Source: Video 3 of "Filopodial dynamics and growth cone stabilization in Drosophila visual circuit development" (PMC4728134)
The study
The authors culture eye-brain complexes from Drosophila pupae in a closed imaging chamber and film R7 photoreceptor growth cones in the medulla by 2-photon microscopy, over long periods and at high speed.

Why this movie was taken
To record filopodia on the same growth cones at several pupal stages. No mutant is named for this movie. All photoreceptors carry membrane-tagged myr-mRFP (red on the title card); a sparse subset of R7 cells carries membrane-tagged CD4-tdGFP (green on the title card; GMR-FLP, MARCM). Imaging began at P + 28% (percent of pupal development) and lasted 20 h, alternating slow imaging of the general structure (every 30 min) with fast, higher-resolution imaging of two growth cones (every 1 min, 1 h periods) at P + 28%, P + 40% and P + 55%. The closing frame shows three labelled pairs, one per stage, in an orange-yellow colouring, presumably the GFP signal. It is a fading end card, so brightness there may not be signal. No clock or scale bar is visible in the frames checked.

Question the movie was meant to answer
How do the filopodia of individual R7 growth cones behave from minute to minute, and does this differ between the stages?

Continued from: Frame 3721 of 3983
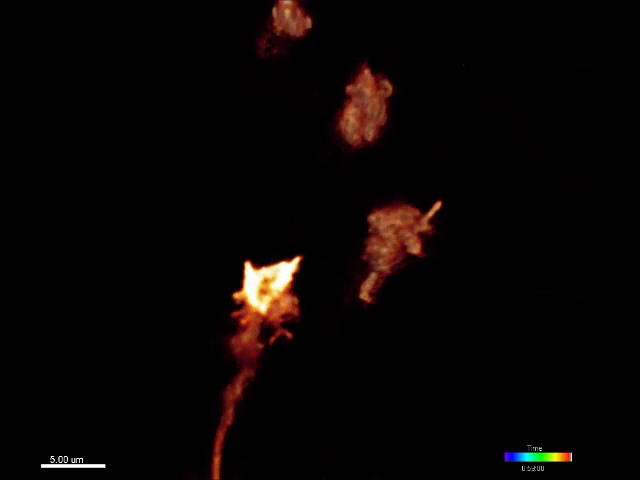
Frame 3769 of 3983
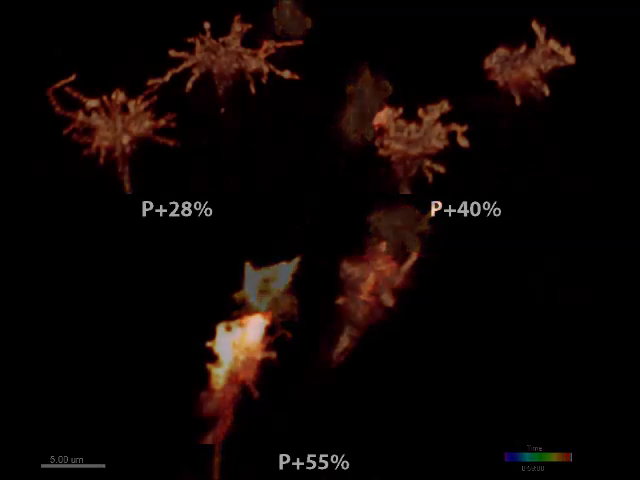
The R7 cells did nothing new here: the P + 55% recording stays paused at 59 minutes, then dissolves into a comparison of two growth cones, apparently the shaft-bearing and middle ones, at all three stages. The doubled outlines are the outgoing view, not added cells.

Side by side, each terminal remodels in steps. At P + 28% many thin filopodia radiate and approach the neighbour; at P + 40% the processes are shorter, some blunt or lobed, yet still fairly numerous; by P + 55% each body is stretched along its axon with only a few short projections. This supports the earlier idea that reach falls before number. The body persists while its fringe shrinks, so the terminal seems to consolidate rather than collapse, probably through reduced filopodial initiation and extension plus adhesion within its column. Three stills show shape but not turnover; evidence for slowing comes from the hourly recordings, and without a mutant the cause remains untested.

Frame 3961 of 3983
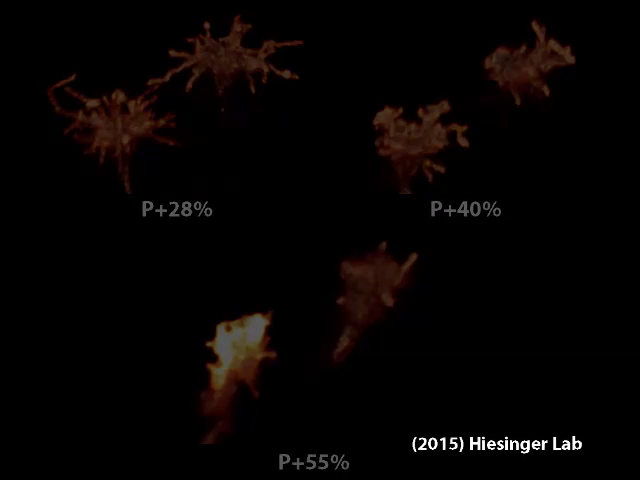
The R7 growth cones do nothing new here: all three pairs keep the same outlines while the end card fades, so the dimming is not loss of CD4-tdGFP.

With the outgoing view gone, the stills appear to come from near the start of each hour. The P + 28% filopodia still converge, the P + 40% cones carry the curled and upright processes they later lost, and the P + 55% shaft-bearing cone again shows small pits. The differences between stages therefore arose in the hours between sessions, while each hour's recording shows turnover around that shape.

So the movie's answer is yes: R7 filopodia behave differently with stage. Long, restless probes give way to shorter ones, then to a few short, steadier projections, while the bodies hold their places. In the two followed cones, projected protrusions reaching more than about 0.7 µm beyond the body fall from roughly 6 to 9 per cone to 2 to 5 and then 1 to 2. Probably fewer filopodia start and extension weakens. Growing adhesion is not an obvious brake: the same study reports that R7 cones lacking N-cadherin have shorter, less active filopodia already at P + 28% (Video 7), so that adhesion molecule supports dynamics at the early stage. Cause, and any link to synapse formation, remain untested here, and only a few cells were followed.

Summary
R7 photoreceptors hold each growth-cone body in one medulla column and tier while filopodia probe the surroundings, probably through locally controlled actin assembly and disassembly. During the first hour (P + 28%), cones spanned up to about 14 µm. Within it, one filopodium appeared in a single one-minute sample and another lived about 6 minutes; the middle cone withdrew a filopodium that had converged on its neighbour, leaving about 2 µm by 20 minutes; and another filopodium persisted through the hour but kept bending and thickening. Late in that hour a shaft behind one cone grew a 3 µm spur. During the next 5 hours, the cones lost prominent loops and long processes. Through the P + 40% hour, they spanned about 8 µm, and single filopodia of a few micrometres grew, shrank and sometimes regrew within minutes. Over the following 12 hours, long side processes disappeared and the bodies compacted, becoming longer along their axons, while nearby shafts gained spurs and knobs. By the P + 55% hour, a few short projections remained, some held throughout and others cycling. The bodies never left their places, so the terminals consolidated rather than collapsed. No cause was tested.

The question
Largely answered for these cells. The movie clearly shows that filopodia behave differently with stage. At P + 28%, long ones extend, bend and withdraw within minutes (frames 857–2161). At P + 40%, shorter ones still turn over (2769–2945). At P + 55%, few start and several persist, although the shaft-bearing cone carries more processes (3601–3721). In the two followed cones, projected protrusions reaching beyond about 0.7 µm fall from roughly 6–9 to 2–5 to 1–2 per cone, and the outline area changing between one-minute samples falls from about 6–8 to 4 to 2 µm². The final comparison (3769–3961) shows the loss of reach, but not turnover.

Lifetimes are not settled across the population. The caption that most last under 8 seconds cannot come from one-minute sampling, and its own arrowed example lasts about 6 minutes, so it probably means 8 minutes. Projection hides short filopodia, only a few cones were followed, and the small drop in number at P + 40% and the speed claims come from captions. Culture age rises with stage, so subtle decline remains possible.

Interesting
1. Shafts just behind the cones grow spurs and knobs, from late in the first hour and more so as the terminals compact (frames 2161, 2273, 3081). They may prepare contacts along the axon, or belong to the shaft swelling that the same study links to R7 lengthening (Video 5). I am confident of the roughening, but not of its function. Test: image shafts every few seconds with actin and presynaptic markers.

2. Filopodia of neighbouring R7s converge, then withdraw (frames 857–2017). They may sense each other through adhesion or repulsion. Withdrawal is clear, but contact is unproven. N-cadherin is one candidate: the same study reports shorter, less active filopodia without it (Video 7), so it is not simply a brake. Test: label neighbours differently, use a contact reporter such as GRASP, and ablate one R7 or remove candidate surface proteins.

3. Single filopodia can be rescued: one at P + 28% keeps changing shape without fully withdrawing (frames 1353–2161), and at P + 40% one shortens and regrows within about 4 minutes (2769–2945). A tip or base may be retained while assembly restarts. I am fairly sure of the behaviour, though gaps between samples could hide replacement; the mechanism is a guess. Test: follow single filopodia at second intervals with actin, tip and adhesion markers, then perturb tip assembly or adhesion.

